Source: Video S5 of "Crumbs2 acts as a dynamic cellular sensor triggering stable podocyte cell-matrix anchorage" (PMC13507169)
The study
The authors express the membrane proteins CRB2, CRB3A or mutants of them in AB8/13 cells, an immortalized human podocyte line grown in 2D, and examine membrane dynamics, cell contacts, forces on the substrate, migration and growth pattern.

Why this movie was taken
It is the control in a set of three coculture movies (CRB2 wt, CRB3A wt, CRB3ΔICD). AB8/13 cells expressing CRB3ΔICD-GFP (practically only the transmembrane domain with an extracellular GFP, no intracellular domain) are grown together with AB8/13 cells expressing only intracellular mCherry. Live confocal imaging. Left panel: overlay, GFP cells green, mCherry cells red. Right panel: same field, GFP in the Fire colour table (colour codes intensity), mCherry in grayscale. The published legend names CRB2-wt-GFP for the left panel, probably a slip. Printed clock 00:00 to 39:45 h; about 15 min per distinct frame, inferred from the clock and frame count. Scale bar 20 µm.

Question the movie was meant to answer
How do CRB3ΔICD-GFP cells move, divide and behave towards one another and towards mCherry cells over time?

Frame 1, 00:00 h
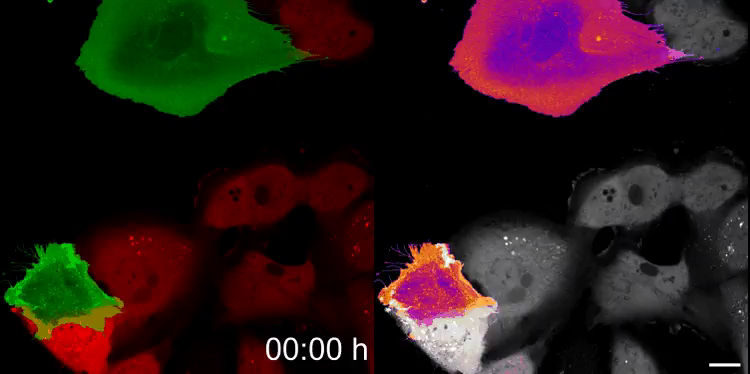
These are cultured human podocytes, cells that in the kidney wrap glomerular capillaries with interlocking foot processes joined by slit diaphragms. In 2D they instead spread, crawl and touch through lamellae and fine protrusions. Crumbs proteins are known from other epithelia to act largely through a short intracellular tail that binds polarity and cytoskeletal-linker proteins. CRB3ΔICD lacks that tail, so this coculture asks how cells behave when they carry little more than a membrane anchor with GFP outside. The mCherry-only neighbours provide the comparison.

The culture is subconfluent, with open substrate left to move into. CRB3ΔICD-GFP reaches the whole surface of both expressing cells, down to hair-like processes, so losing the tail does not prevent membrane delivery. It is weaker over the central cell body and stronger in the margins, probably because upper and lower membranes lie close together there. mCherry fills the neighbours' interiors.

The large GFP cell is broadly spread and reaches an mCherry cell through a tapered tip. The smaller one bears thin fibres on its free side, either filopodia or retraction fibres, and its opposite margin overlaps a bright mCherry cell. That suggests one cell lies over the other, so the two types are not strictly separated at the start.

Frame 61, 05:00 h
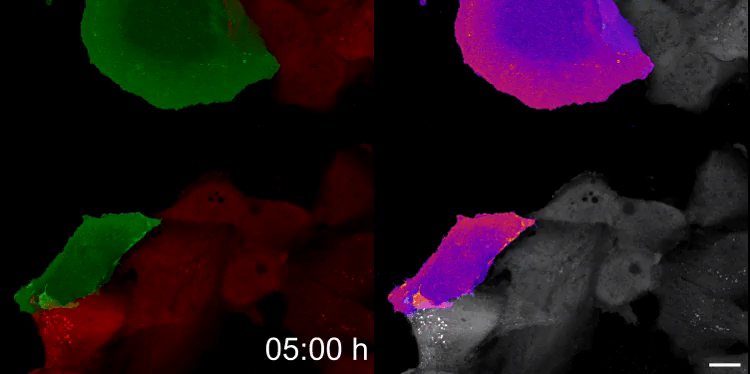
The smaller CRB3ΔICD cell changes from a compact shape to an elongated, polarised one. Its front advances roughly 50 µm along the free edge of the mCherry group, while its rear stays near the bright mCherry cell, so this is mostly stretching with modest body displacement. Probably actin-driven protrusion pulls against a rear still held by adhesions. The fibres on its free side shorten and largely vanish by 02:30, and its overlap with the bright cell shrinks to a narrow border, with only a small rear overlap by 05:00. A tailless Crumbs evidently does not prevent polarised spreading or contact with mCherry cells.

The large GFP cell first withdraws its tip, leaving probable retraction fibres at 02:30, but an mCherry neighbour then advances against it and the two overlap along that margin. Meanwhile mCherry cells spread and close gaps among themselves. Both labels dim across cells, suggesting bleaching, perhaps with flattening, rather than selective loss of CRB3ΔICD.

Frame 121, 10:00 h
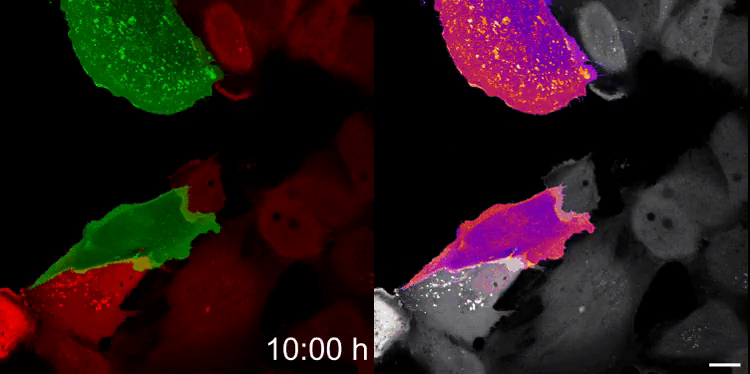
The smaller CRB3ΔICD cell turns its stretch into migration: its body moves roughly 40 µm along the mCherry group, while its rear tip lags and is drawn into a thin tail. Fibres at its rear free edge around 09:00 are probably retraction fibres left as that edge pulls in. Its overlap with the bright, granular mCherry cell widens by 07:30–08:15, then narrows to a strip, while a second, even brighter mCherry cell arrives beside its tail. From 08:15 its front overlaps the mCherry cell ahead, and a second lobe enters the gap beside it, so contact does not stop its advance.

The large GFP cell is deeply overlapped by another granular mCherry cell at 07:30, but they largely separate by 09:00, with thin strands stretched from the contact. This looks like a transient, weakly held contact. CRB3ΔICD puncta, sparse in the large cell from about 05:30, multiply steeply after 08:15 as it narrows, perhaps endosomes or folded surface membrane.

GFP brightens again in both cells, so bleaching alone cannot explain the earlier dimming.

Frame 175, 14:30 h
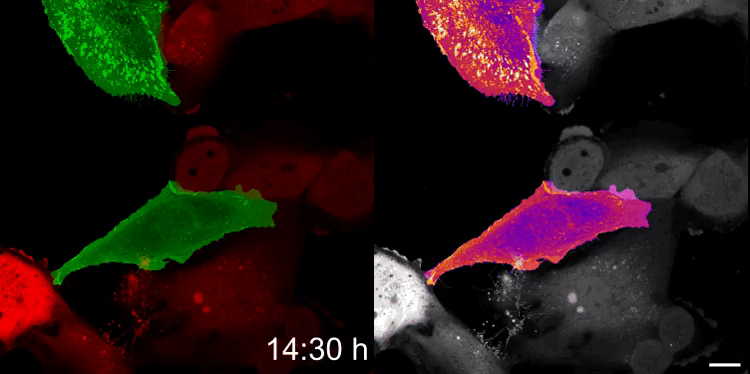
The bright, granular mCherry cell beside the smaller CRB3ΔICD cell appears to die. It pulls in its margins by 11:15–12:00, is compact at 12:15, and by 12:30 has lost its diffuse mCherry, leaving a tight ball of granules that unfolds into branching, beaded strands by 13:15. Such rapid loss suggests membrane rupture, perhaps after apoptosis; the cell could instead have rounded up and detached, leaving only membrane remnants in the focal plane, although no respreading follows here. Surviving granules may be mCherry held in lysosomes, where it resists degradation. One death beside a GFP cell does not show that contact caused it.

The smaller CRB3ΔICD cell survives and keeps migrating: its front advances roughly 35 µm and overlaps mCherry cells ahead, while its rear tip follows by less and now touches a second, very bright mCherry cell. It does not fill the vacated space by 14:30, though some remnants overlap its margin, either stuck there or being taken up.

The large CRB3ΔICD cell withdraws from another transient mCherry overlap, leaving probable retraction fibres. Its puncta enlarge into patches and streaks, consistent with either endosomes or folding membrane.

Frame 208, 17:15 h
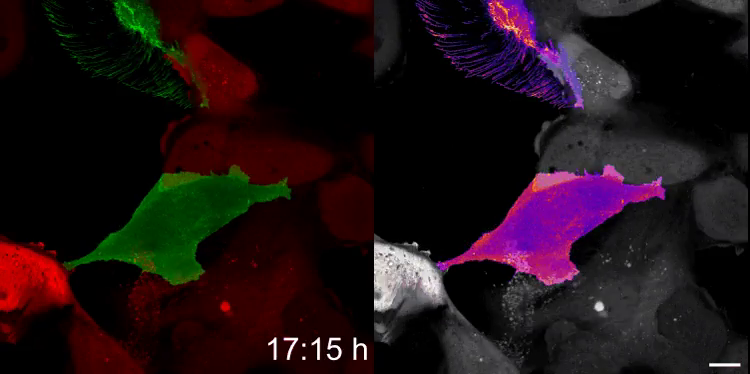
The large CRB3ΔICD cell abruptly pulls in its free margin between 16:45 and 17:15, after holding a broad shape until then. It leaves dozens of roughly parallel retraction fibres, tens of micrometres long, tracing its former outline. Probably cortical actomyosin contraction outpaced adhesion release, drawing out membrane tethers still anchored at their tips. In HeLa cells such tips stay at the old footprint during mitotic rounding but slip when interphase cells are forced to detach [PMC10165398], so the pattern here favours mitotic rounding; a sudden migratory retraction is still possible, because its body largely leaves view and no chromosomes are labelled. A thin sheet still overlaps the mCherry neighbour, so the retraction is uneven. CRB3ΔICD on the fibres shows they are membrane-bounded.

The smaller CRB3ΔICD cell slows and becomes multipolar. Its front gains only about 10 µm and narrows, its rear thins to a tail beside the newly arrived, very bright mCherry cell, and lobes extend onto mCherry cells on both sides. One overlap widens from 15:45, and a bright curl at 16:15 suggests a ruffle or fold. Competing protrusions probably divide its traction.

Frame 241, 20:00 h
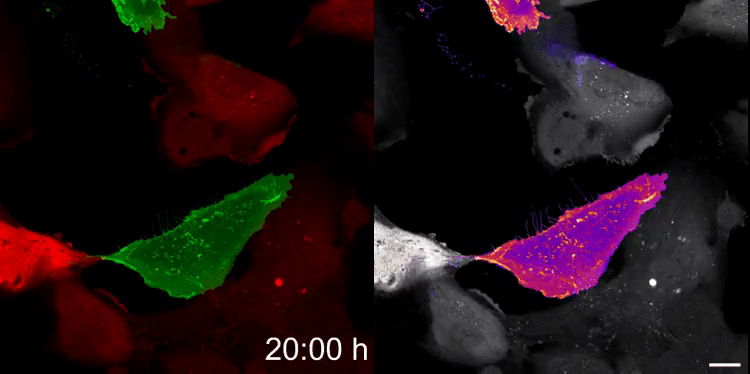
The smaller CRB3ΔICD cell resolves its competing protrusions. It gives up the lobe on the mCherry group beside its free edge and becomes a wedge, while its front gains little ground. The overlap is nearly gone by 18:00. By 19:30 the margin has pulled in, leaving thin retraction fibres, and a gap opens by 20:00. The mCherry cells contribute, as an elongated one there rounds to a ball by 19:30. The tail contact persists instead: the bright mCherry cell tapers toward it, suggesting a connection under tension. From 19:30 this cell gains bright puncta and streaks, as the large one did earlier, perhaps endosomes or membrane folds as spread area shrinks; a focus shift may contribute.

The large cell probably divides. Its rounded body stays at the field's edge until 18:45, stretches into two lobes at 19:00, and by 19:30 has become two bodies roughly 30 µm apart. One spreads a ragged margin back into view by 20:00; the other, smaller and dimmer, moves over the mCherry cells to the granular cell's edge. Two hours of rounding followed by a split fits mitosis, though the second body could be a large fragment, and no chromosomes are labelled. The old retraction fibres break into beaded pieces by 19:00.

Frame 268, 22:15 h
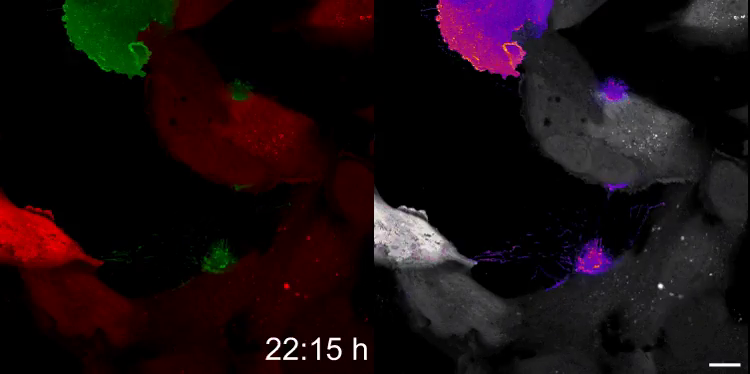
The smaller CRB3ΔICD cell rounds up abruptly. Until 21:45 it narrows but stays stretched, tailing onto the bright mCherry cell while its front forks onto mCherry cells on both sides. Then it collapses from roughly 140 µm end to end to about 70 µm at 22:00 and a spiky spot about 20 µm wide at 22:15, with radiating fibres marking its former reach. Its base has probably pulled in while most of the body rose above the focal plane. Mitotic rounding is the leading guess, since fibres anchored at the old footprint are typical of it, but detachment or early death could look similar. Both long contacts yield, and a GFP tuft stays pinned on the mCherry edge.

The upper GFP cell broadens, supporting respreading after its rounding. The smaller, dim GFP body that separated from it reaches the granular mCherry cell's margin, joins the membrane traces there at 20:15 and settles as a compact, fringed patch. It does not spread while its larger partner does, so it is a poorly adherent daughter or a big fragment rather than membrane merely torn off on this neighbour.

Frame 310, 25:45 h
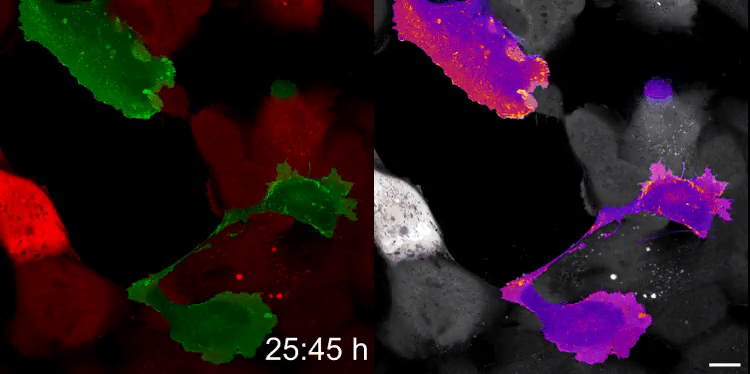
The smaller CRB3ΔICD cell was in mitosis: its rounded body splits into two lobes by 22:45, and by 23:15 two spread daughters sit side by side. Each inherits GFP-labelled membrane and spreads rapidly, so lacking the Crumbs tail does not block cytokinesis or re-adhesion. CRB3ΔICD is about twice as bright where the daughters touch from 23:15 to 24:00, as expected if two margins overlap or membrane is folded at the cleavage site; this need not mean the protein is recruited there.

The contact is brief. By 24:30 only narrow bridges join the daughters, and they crawl on until their bodies lie roughly 100 µm apart. Their link is drawn into a thin strand by 25:45, either an uncut intercellular bridge or adhering tails; abscission cannot be resolved. Opposed traction probably stretches it and aids separation. Both daughters overlap mCherry cells, and the upper one withdraws a long side process.

The large GFP cell elongates, keeping a ruffled margin. The compact GFP patch at the granular mCherry cell's edge has not spread after over five hours, so if it is a daughter it is not a healthy, adhering one.

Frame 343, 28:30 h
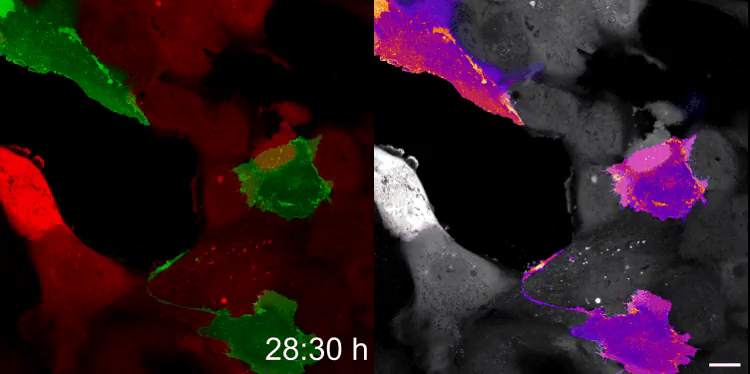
The granular mCherry cell divides. It rounds up between 27:30 and 27:45, shows a dark bar across its middle at 28:15, probably aligned chromosomes excluding soluble mCherry, and by 28:30 has split into two bodies. The upper daughter's sheet overlaps the rounded cell from 28:00, so a dividing neighbour does not repel it. The GFP patch at this cell's far edge fades as its support rounds away, which may be a focus change rather than loss.

The sisters lose their visible link at the same time. The upper daughter stays joined to the strand until about 27:30; by 28:00 it has pulled in its tail and is compact. The freed strand shortens into a brighter streak along the mCherry cell's free edge, as expected when tension is released and slack membrane gathers. The lower daughter keeps its end as a thin tail bent around that cell. Whether this was abscission or a torn adhesion remains unresolved.

The large CRB3ΔICD cell briefly widens its mCherry overlap until 27:00, then withdraws to a tapered tip, leaving fine fibres. mCherry cells now border the open substrate in a smoother, concave arc, probably edges under tension.

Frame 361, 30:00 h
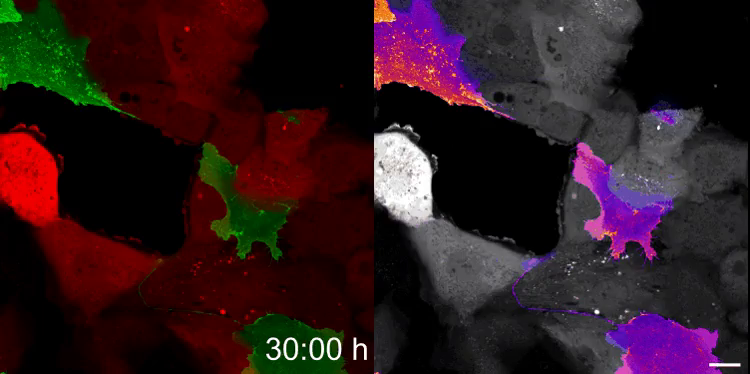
The two mCherry daughters of the granular cell respread, and the upper CRB3ΔICD daughter yields ground to them and repolarises. By 28:45 its overlapping sheet withdraws from the nearer newborn, leaving a cup around it. As that cell flattens, a second, dimmer overlap forms by 29:00 and persists, so which cell lies on top is unclear. The cup's far arm retracts by 29:30, while new lobes reach the open substrate's edge and push the opposite way with fine filopodia-like tips. Probably protrusion is being redirected to less crowded sides, and the tailless Crumbs does not prevent it.

The GFP patch reappears on the other newborn mCherry cell as it spreads, and from 29:30 the brightest GFP sits in a spot nearly free of mCherry. The patch is thus displacing its host's cytoplasm, either pressed into the surface or being engulfed. Its fading was a change of focus or height, not loss.

The freed strand's bright streak shrinks to a faint spot as mCherry cells close along the free edge, though the lower daughter keeps its tail. The large CRB3ΔICD cell advances its free margin roughly 10 µm and regains puncta. The bright mCherry cell rounds, shortening its tapered end.

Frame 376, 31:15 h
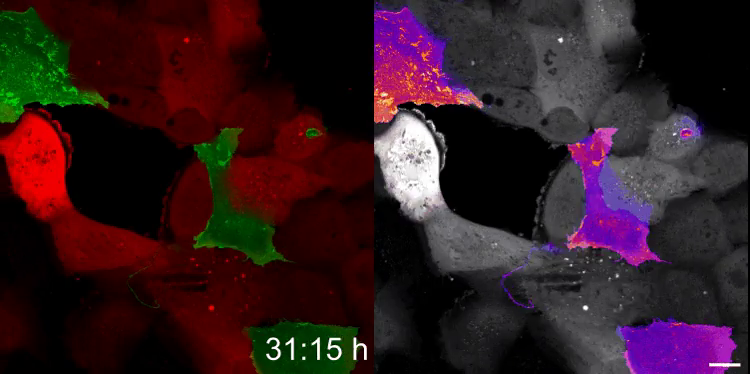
The upper daughter stretches between two opposed broad ends. One reaches roughly 10 µm farther along its mCherry neighbours; the other replaces its finger-like tips by 31:15 with concave margins between pointed corners, which suggests tension between anchored points. Its overlap with one granular mCherry daughter persists while that cell parts from its sister, so a mixed contact outlasts the contact between mCherry sisters here. Another mCherry cell advances roughly 10–15 µm into the open substrate behind a ruffling edge.

The lower daughter's tail is still attached at 30:30 but detached by 30:45. The strand stays on the mCherry cell, evidently a leftover membrane tether, adhering or internalised; the break does not date abscission.

The large CRB3ΔICD cell retracts its tapered tip roughly 20 µm, and its bright membrane gathers into streaks and clumps, as in earlier shrinkage. Another lobe meets or nearly meets the advancing bright mCherry cell by 31:00. That cell necks toward its mCherry neighbour, probably pulling on it.

The GFP patch rides on the other granular daughter and condenses into a small ring around an mCherry-poor centre as that cell rounds, perhaps a folded or engulfed fragment.

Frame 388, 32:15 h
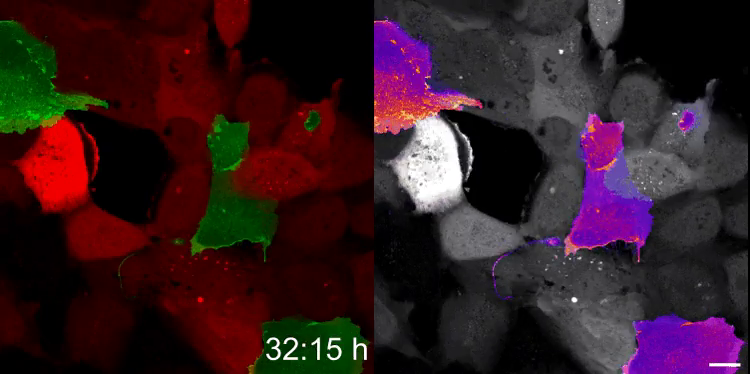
The mCherry cells close in on the open substrate by crawling and contracting. The bright cell broadens and moves forward, its ruffling edge advancing roughly 15 µm, while cells on the opposite side join up and seal a corner by 32:15. Between 32:00 and 32:15 its neighbour abruptly shortens by about 20 µm from its tapered end, so adhesions there give way; this could be local release under actomyosin tension or the start of mitotic rounding.

The large CRB3ΔICD cell keeps its new contact with the bright cell but draws in its other margin. A concave notch, edged by a bright fold or fibre at 31:45, leaves a narrow arm held on an mCherry neighbour. Contact with mCherry cells therefore persists at some points while spread area shrinks.

The upper daughter widens its narrow end and loses the forked tip, while a corner at the other end withdraws, leaving a thin fibre.

The GFP patch opens into a smooth oval about 12 µm across, rimmed by GFP and with mCherry largely excluded from it, by 31:45–32:00, then crumples by 32:15. This looks like a vacuole-like pocket, so the host has probably engulfed the GFP body or folded around it. Normal tissue cells, kidney lines included, can engulf dead neighbours [PMC6695441].

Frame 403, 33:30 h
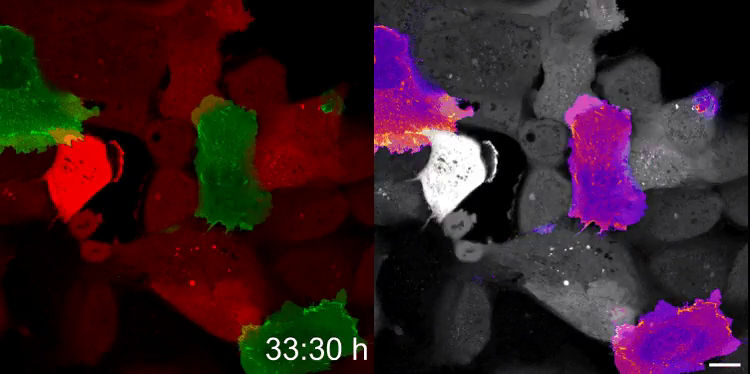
The mCherry cell below the bright one divides. It draws in to a ball by 33:00, and between 33:15 and 33:30 that ball becomes two small bodies. Each has a darker centre, probably compact chromatin excluding soluble mCherry, and the upper one already has a ragged, spreading margin. Its sudden shortening just before 32:15 fits the start of this mitotic rounding. As it rounds, the bright cell loses its broad contact, tapers toward it and leaves fine fibres, while its ruffle collapses and re-forms.

The upper CRB3ΔICD daughter shifts traction. From 32:45 it extends a lobe over an mCherry cell at its upper end, nearly loses its overlap with the granular daughter by 33:30 and pulls in its lower corners, moving roughly 10 µm. Its sister and the large CRB3ΔICD cell also spread lobes over mCherry cells from about 33:00, so overlap keeps forming without the Crumbs tail.

The curved part of the leftover tether breaks up, but a GFP clump remains near the upper daughter's rear. The GFP-lined pocket reaches its host's edge at 32:30 and becomes ragged and punctate, so if it was enclosed it did not stay a sealed oval.

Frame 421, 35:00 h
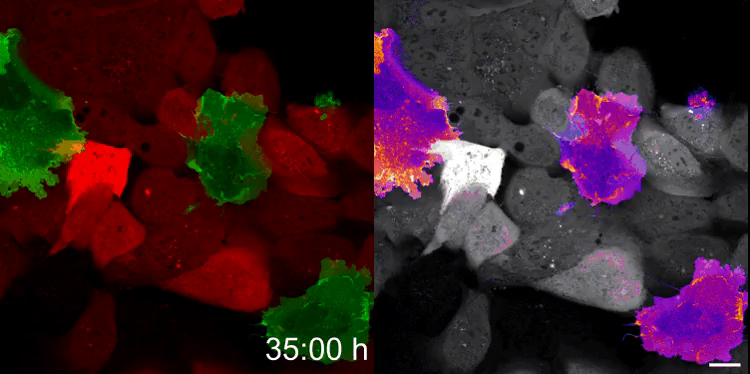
The mCherry division completes: both daughters spread within an hour and lie side by side, flattened along a shared border. From 34:15 they grow up against the bright cell, which becomes indented by 35:00, while one extends a tapered process away from it. Their spreading, the bright cell's roughly 10 µm advance and the movement of the cells opposite seal the open substrate: the gap, about 1,500 µm² at 33:30, is a slit at 34:30–34:45 and gone by 35:00. The bright cell's straight, pointed edges suggest tension at its contacts.

The elongated mCherry cell above the upper CRB3ΔICD daughter probably divides too. Dark bars appear in it at 34:00–34:15, and by 34:30 its lower part has parted as a rounded body that settles beside the daughter as a separate cell.

The large CRB3ΔICD cell keeps its overlap with the bright cell and extends ragged lobes roughly 25 µm over mCherry neighbours. The lower daughter instead loses its mCherry overlap and shifts roughly 15 µm away, leaving fine fibres. The upper daughter draws in its lower end by about 15 µm and becomes notched, yet overlaps cells on both sides, including the new one. The tailless Crumbs therefore supports contacts that keep turning over rather than a stable border.

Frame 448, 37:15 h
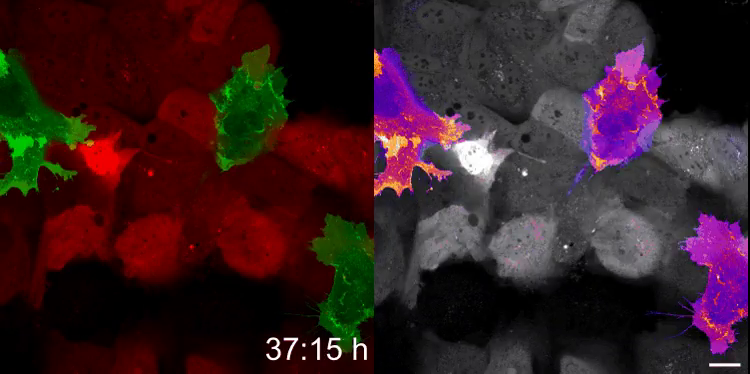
Both CRB3ΔICD sisters shift traction onto mCherry cells. The lower one grows a lobe roughly 25 µm farther across its mCherry neighbour while its opposite margin withdraws roughly 35 µm, with taut retraction fibres from 35:45. The upper one travels roughly 20–30 µm behind a similar overlapping lobe. The GFP clump left from the old tether persists: it lengthens into a strand from 35:00 and touches the upper daughter's rear from 35:30, so the departing cell is probably pulling on membrane left hours earlier.

The bright mCherry cell collapses from a broad square to a spiky body by 36:00, leaving its neighbour's daughters and trailing a thin process. Retained mCherry argues against membrane rupture; contraction or early rounding is likelier. The large CRB3ΔICD cell re-extends a lobe toward it but splits its lower margin into arms around a deep notch.

The mCherry daughters part and the wedge-shaped mCherry cell beside them rounds its outline by 36:30, yet the substrate gap that closed stays covered. The separate dim area on the daughters' other side, open substrate or cells with very little mCherry, keeps roughly its size.

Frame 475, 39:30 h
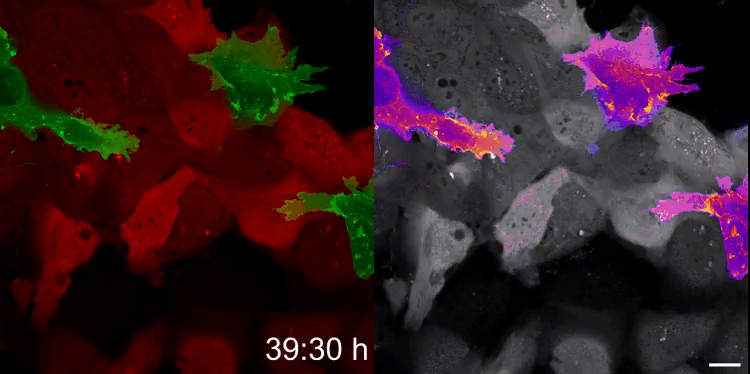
All three CRB3ΔICD cells commit to broad lobes over mCherry neighbours and withdraw elsewhere, so overlap still forms readily without the Crumbs tail. The large cell draws in its lower arms by 38:00, leaving scraps of membrane, and pushes its remaining lobe roughly 25–30 µm forward. The lower sister's first thin, bulb-tipped probe at 38:15 retracts by 38:45, but a broader one overlaps an mCherry cell by 39:30 while its opposite end pulls in roughly 50 µm. The upper sister fans out with pointed protrusions. Its rear pulls away from the old tether remnant by 38:15–38:30, and the released strand shrinks to a compact GFP patch on the mCherry cells. That patch is therefore membrane shed when the sisters separated, still present about eleven hours after their link broke.

The bright mCherry cell briefly broadens at 38:00, then shrinks beneath or beside the advancing lobe and is nearly gone by 39:30. Detachment, death or rounding above the focal plane all remain possible, so early rounding is no longer clearly favoured. The other mCherry cells respread and rejoin, and the earlier gap remains covered.

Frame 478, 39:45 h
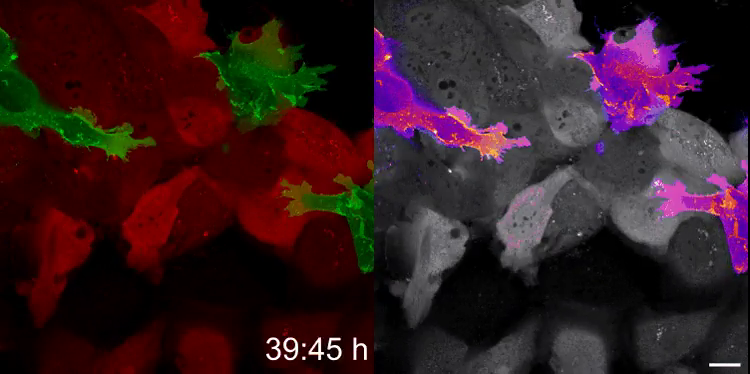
The CRB3ΔICD cells end the movie still remodelling their edges over mCherry neighbours. The large cell pushes its front roughly 10 µm farther, narrowing it to a finger-like tip with a side lobe behind. The lower sister gains little reach, but its overlapping end splits and fans out, probably as actin protrusion resumes at several points along the edge. The upper sister draws in its side arm, leaving a concave, bright-edged margin that suggests tension, and a window opens in its thin upper sheet.

The tether remnant persists as a GFP patch nearby, slightly shifted and reshaped, and the last mCherry traces of the collapsed bright cell fade, leaving its fate unresolved.

Over nearly 40 h, CRB3ΔICD cells migrated and overlapped mCherry cells, divided once clearly and once probably, and formed no lasting border either with mCherry cells or between sisters. Whether full-length Crumbs alters this must come from the companion movies.

